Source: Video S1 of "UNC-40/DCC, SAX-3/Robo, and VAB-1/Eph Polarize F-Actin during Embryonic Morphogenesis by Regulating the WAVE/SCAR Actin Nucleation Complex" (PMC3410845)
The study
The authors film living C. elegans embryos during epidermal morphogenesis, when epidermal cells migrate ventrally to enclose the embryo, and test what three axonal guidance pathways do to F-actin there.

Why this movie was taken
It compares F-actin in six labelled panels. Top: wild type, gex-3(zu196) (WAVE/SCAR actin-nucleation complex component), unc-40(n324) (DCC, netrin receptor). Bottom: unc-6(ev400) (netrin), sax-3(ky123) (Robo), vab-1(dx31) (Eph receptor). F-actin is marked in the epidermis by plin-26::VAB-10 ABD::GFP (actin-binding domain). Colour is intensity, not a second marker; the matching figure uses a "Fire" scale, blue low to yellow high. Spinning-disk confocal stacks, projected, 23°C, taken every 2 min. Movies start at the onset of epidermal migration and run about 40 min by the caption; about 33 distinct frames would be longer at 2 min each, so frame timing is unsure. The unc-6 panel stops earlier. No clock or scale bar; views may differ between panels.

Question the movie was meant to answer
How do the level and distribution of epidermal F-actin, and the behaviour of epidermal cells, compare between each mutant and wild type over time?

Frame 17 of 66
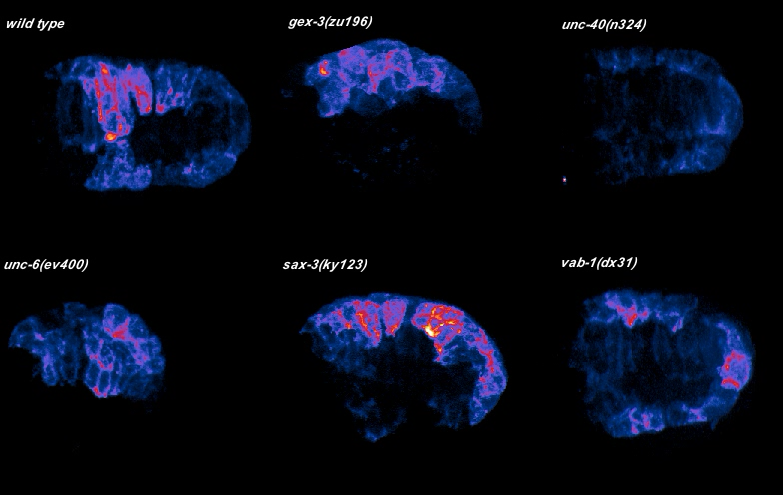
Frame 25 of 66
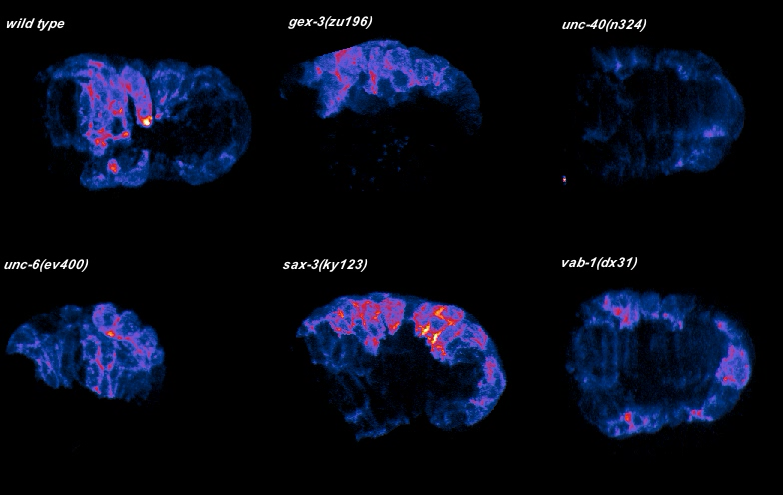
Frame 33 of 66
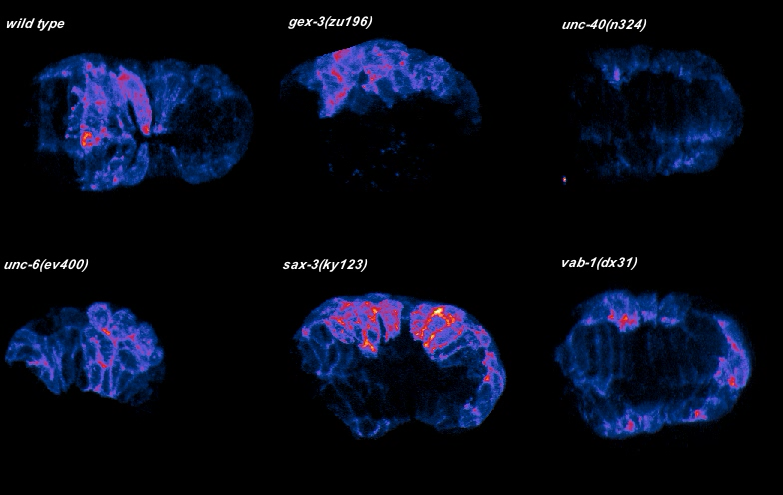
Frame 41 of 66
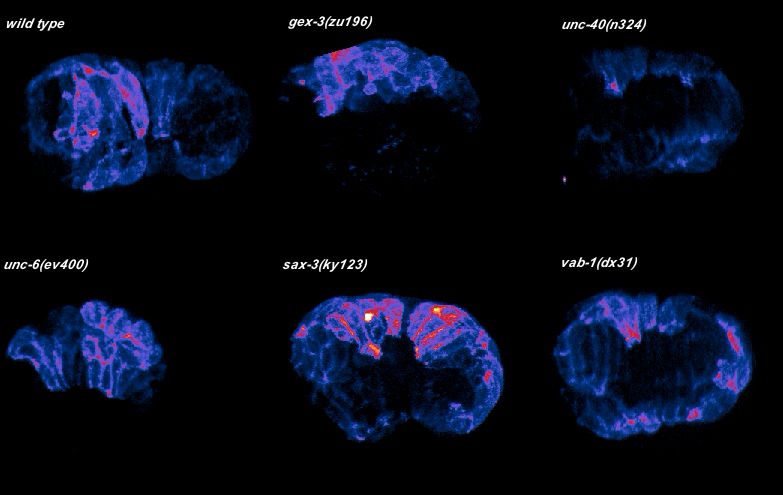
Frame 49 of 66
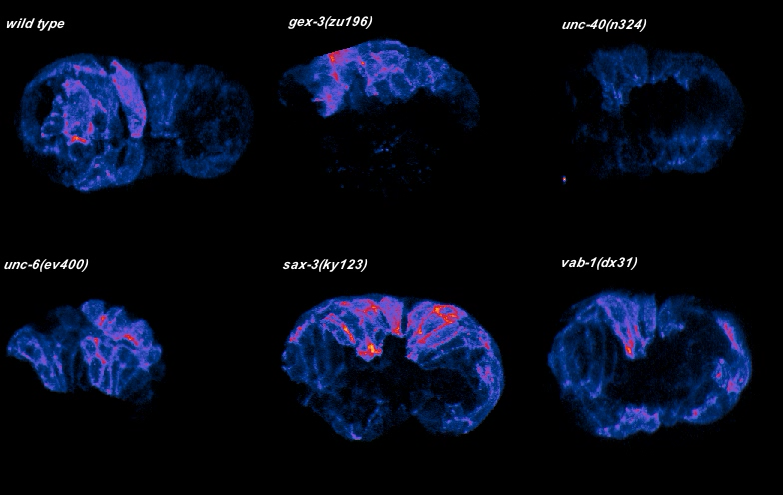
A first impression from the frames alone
The lagging flank sends out a protrusion just opposite an approaching tip. Seen: the wild-type opposite flank raises a dim protrusion around frames 11-13, as the first leading cell comes near and at the same anterior-posterior position. The opposite vab-1 flank stays flat for most of the movie, then throws out thin F-actin-rich spikes around frames 54-55 facing the wedge tip, though this is far later. Inference: the approaching cell may trigger or orient its partner through filopodial contact, a short-range cue or substrate tension, rather than both sides following a shared clock. If so, that response survives loss of VAB-1.

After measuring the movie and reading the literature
Both embryo flanks protrude before meeting at midline
While skin cells close the belly of a worm embryo, the slower side does send out actin-rich protrusions opposite the faster side before the two visibly touch, but these movies cannot tell a response to the approaching cell from matching cells running the same programme with a delay.

In C. elegans ventral enclosure, two leading epidermal cells on each side crawl to the ventral midline and meet their counterparts. The first reader saw the slower flank protrude opposite the approaching tip and suggested a partner-triggered response. The cause could not be tested: no cell was stalled or removed, and there is one embryo per genotype.

The protrusions are real. The file holds 33 distinct frames, each shown twice. In wild type the lower front is steady for four steps, then advances from frame 9; in vab-1 it is steady until about step 24, and spikes appear at frame 51. In 4 of 4 opposed pairs measured (two per genotype) the lower cell extends, and in 4 of 4 it starts after the upper cell.

How close are the cells when the second side starts? With the 5 and 8 px onset rules the gap is 25-39 px and 32-37 px in wild type, 32-41 px in the first vab-1 pair and 48-56 px in the second. So 3 of 4 agree, although the lag is 1-6 steps in wild type and 6-10 in vab-1. That goes against my first argument that no common distance exists, and it is what a cue acting at a distance would predict. It also fits a shared programme that is delayed on one side and slowed by loss of VAB-1; Figure 2B shows that vab-1 leading-cell protrusion and meeting are delayed.

Two findings favour the shared programme. The lower cells extend in the same order as the upper ones, each facing its opposite number. And in the single vab-1 cell tested, F-actin builds up at the lower edge from steps 21-25, with the gap still about 64-54 px, before it protrudes, though its control region was too noisy to use. A strict common clock fails, since no pair starts together, but the lower flank lies at the edge of the projection and its early growth is foreshortened (inference).

Direct contact is less likely. No bridge is seen at onset, and in Video S3 the vab-1 spikes first appear at about 38 min, some 80-90 px from the upper tip, with the tips close only by 44-46 min. One dim streak below that tip at 36 min could be a thin process or an underlying cell. Video S3 also shows lower protrusions in sax-3 and wild type; Video S2 is cropped and cannot test it.

That contralateral protrusions meet at the midline is published (PMC2045632; PMC7710025), and the source paper times the meeting but analysed protrusions on one side. What is left is an onset order and gap in two embryos. "The response survives loss of VAB-1" is not shown to be a response.

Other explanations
1. Cue at a distance from the approaching cell (diffusible, or tension through underlying neuroblasts): about 20%. For: lower starts after upper in 4 of 4 pairs; similar onset gap in 3 of 4 despite different timing. Video S3 vab-1 spikes appear about 80-90 native px from the upper tip; by a rough by-eye scaling of about 1.9 this is about 44-49 px of Video S1, so it fits such a distance. Against: the second vab-1 pair starts at 48-63 px; edge F-actin rises earlier (1 cell); nothing perturbs one side.

2. Direct filopodial contact: about 5%. For: roughly the same body position. Against: no actin bridge seen at onset in the 4 pairs; about 80-90 px separation at first S3 vab-1 spikes. Not excluded: in S3 frame 37 a dim streak runs from below the upper tip towards the lower left; it may be the edge of an underlying cell or a thin process, and brief processes could fall between frames.

3. Projection alone, the lower edge rolling into view: about 7%. For: lower flank is at the limb; wild-type second-cell outer edge drifts. Against: new discrete spikes with a nearly still outer edge in vab-1.

4. Something else, such as substrate clearing by neuroblasts on that side: about 3%. Untested.

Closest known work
Nearest: PMC2045632 (opened by keyword). Same: protrusions of contralateral partners meet at the ventral midline. It also reports that in unc-34;wsp-1 embryos, cells that fail to meet recruit junction molecules to the leading edge without contact with a contralateral partner. Differs: junction proteins, not protrusion onset. Left as new: only the order and gap at which the second side starts, in two embryos.

PMC7710025 (opened by keyword): times first protrusion to first meeting of contralateral leading cells; cites anillin as needed for contralateral alignment, perhaps via neuroblasts. Differs: no left-right lag.

PMC13072950 (review, opened by keyword): leading cells on each side extend and meet; filopodial priming. Differs: junction assembly. Raich 1999 not opened.

PMC2274882 (opened by keyword): plc-1 leading cells fail to meet; no trigger test.

PMC6469929 (abstract only): fly dorsal-closure flanks become more matched before fusion; other organism.

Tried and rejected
My first version argued that onset gaps share no common value; the rule-based onsets contradict this for 3 of 4 pairs, so that argument is withdrawn. It also used the early S3 vab-1 spikes as evidence against a distance cue; after rough scaling they are neutral or favourable to it.

Failed or discarded: inward threshold tracing ran through dim cells, replaced by the longest dark run per column. Inverting the colour scale with the ImageJ Fire table left large residuals. Posterior enrichment control too noisy. vab-1 tip table failed twice, and the planned automatic S3 gap measure did not run, so S3 distances are read by eye from checks. unc-40 lower flank too dim. The sax-3 lower flank was viewed, not measured.

